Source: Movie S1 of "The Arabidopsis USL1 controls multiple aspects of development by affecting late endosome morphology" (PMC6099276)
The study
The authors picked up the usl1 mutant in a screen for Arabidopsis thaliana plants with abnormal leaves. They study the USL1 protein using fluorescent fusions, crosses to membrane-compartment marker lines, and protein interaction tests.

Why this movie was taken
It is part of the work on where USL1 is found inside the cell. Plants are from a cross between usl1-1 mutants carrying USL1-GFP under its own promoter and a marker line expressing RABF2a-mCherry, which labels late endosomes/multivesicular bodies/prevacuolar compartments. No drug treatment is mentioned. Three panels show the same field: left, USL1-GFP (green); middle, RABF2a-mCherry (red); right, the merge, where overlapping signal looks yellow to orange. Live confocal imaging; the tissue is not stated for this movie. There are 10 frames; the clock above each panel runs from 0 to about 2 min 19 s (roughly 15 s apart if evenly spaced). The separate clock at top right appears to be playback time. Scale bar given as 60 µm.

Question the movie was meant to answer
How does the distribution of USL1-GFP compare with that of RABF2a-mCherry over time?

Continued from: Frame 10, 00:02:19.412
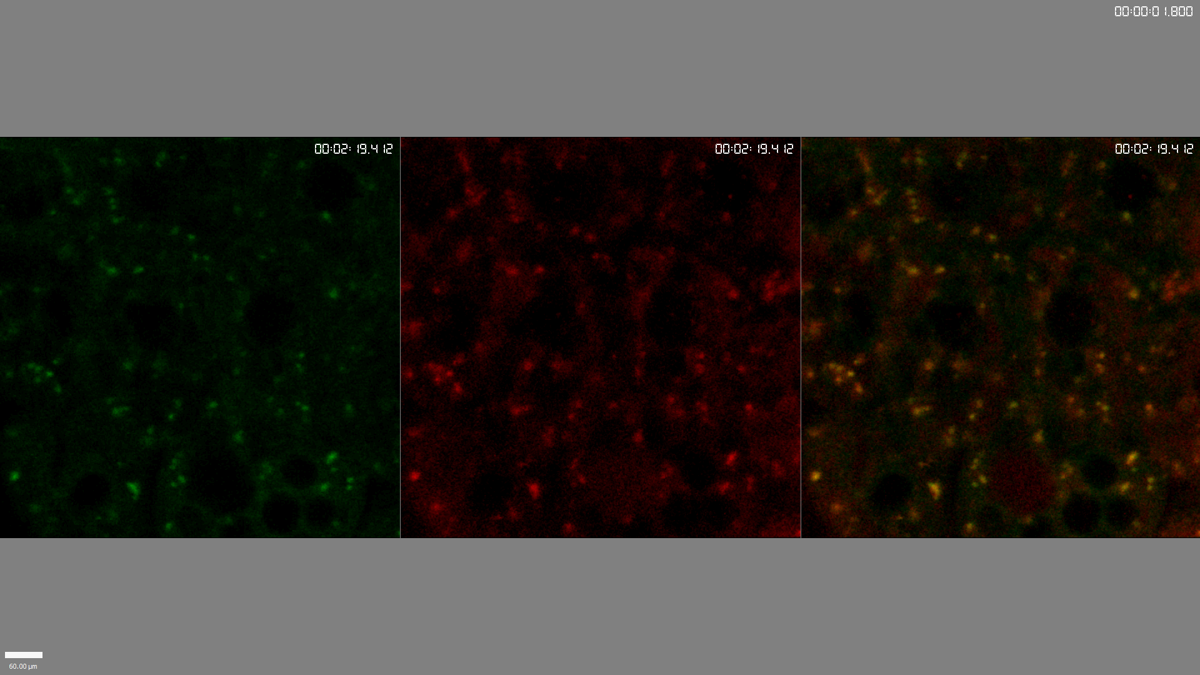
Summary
Late endosomes collect membrane proteins and cargo bound for the vacuole. RABF2a, a Rab5-type GTPase, marks these bodies, which from other work mature through a Rab5-to-Rab7 exchange and fuse with the vacuole (PMC7203423). At 0 s, USL1-GFP is concentrated on small bodies above a faint cytoplasmic haze, and nearly all the distinct ones carry RABF2a-mCherry. Through 2 min 19 s, the upper-left bodies barely move and keep both markers where signal allows. In the lower field, endosomes jostle: a body beside a dark, vacuole-like region compacts by 31 s, loosens and broadens by 46 to 62 s and is compact and bright again at 77 s, with little change in total USL1 from 31 to 77 s. It then shifts back and forth with both proteins aboard, probably through local cytoskeletal or cytoplasmic forces. Between 77 and 108 s it and the left-margin body move in opposite directions, so uniform drift cannot explain their motion. RABF2a-mCherry dims much more than USL1-GFP, then rises at 124 s below a straight boundary and is even again at 139 s, so intensity changes do not report Rab turnover.

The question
USL1-GFP is found mainly on RABF2a-positive late endosomes and stays with them as they move. At one detection threshold, 94 to 100% of USL1 bodies in each frame coincide with RABF2a, against 12 to 23% when one pattern is displaced. In the other direction, 82 to 98% of RABF2a bodies carry USL1, but this falls to 57 to 83% when dimmer bodies are counted, so it depends on detection and is not an occupancy. Shared displacement is clearest at 62 s for the body entering from the left edge, and at 77, 93, 108 and 124 s for the bodies beside the lower-left dark region and at the left margin. USL1 also has a faint diffuse pool. Coarse sampling and one optical section limit the tracking, and molecular exchange and function are untested. The paper's supplement models USL1 on yeast Vps38p. Arabidopsis VPS38 belongs to a kinase complex that makes the endosomal lipid PtdIns3P, and vps38 mutants have enlarged Rab5-marked late endosomes (PMC6016017). A late-endosomal USL1 would therefore suit a lipid-kinase role, but this movie does not show one.

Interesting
First, some RABF2a patches carry little USL1, although others are well labelled. A broad patch near the right edge keeps this difference from 31 s to the end. It may be a group of endosomes at another maturation stage, or another labelled membrane; blur or weak GFP could also hide USL1. Confidence is moderate in the imbalance, low in the cause. Quantified three-dimensional imaging with trans-Golgi network, tonoplast and RABF1 (ARA6) markers would test it.

Second, endosome groups form at the left margin. A pair tightens by 46 s, a separate body joins it between 62 and 77 s, and the group then stays together, showing two lobes at 108 s. In root hairs, late endosomes pair without fusing, while brightening that lasts beyond about 20 s suggests clustering or fusion (PMC4731515); the lobes here suggest clustering, without excluding later fusion. Confidence is moderate in the approach, low in the outcome. Fast volumetric imaging would distinguish these; actin disruption would test what drives the movement.

Third, one large rounded region contains diffuse mCherry but little GFP from the first frame, unlike neighbouring dark regions. It could be a nucleus with free mCherry, though no nucleolus-like gap is resolved, or a vacuole where mCherry outlasts GFP. I am confident of the contrast, not the identity. DNA and tonoplast labels, plus an immunoblot for free mCherry, would help; a control without mCherry would exclude autofluorescence.

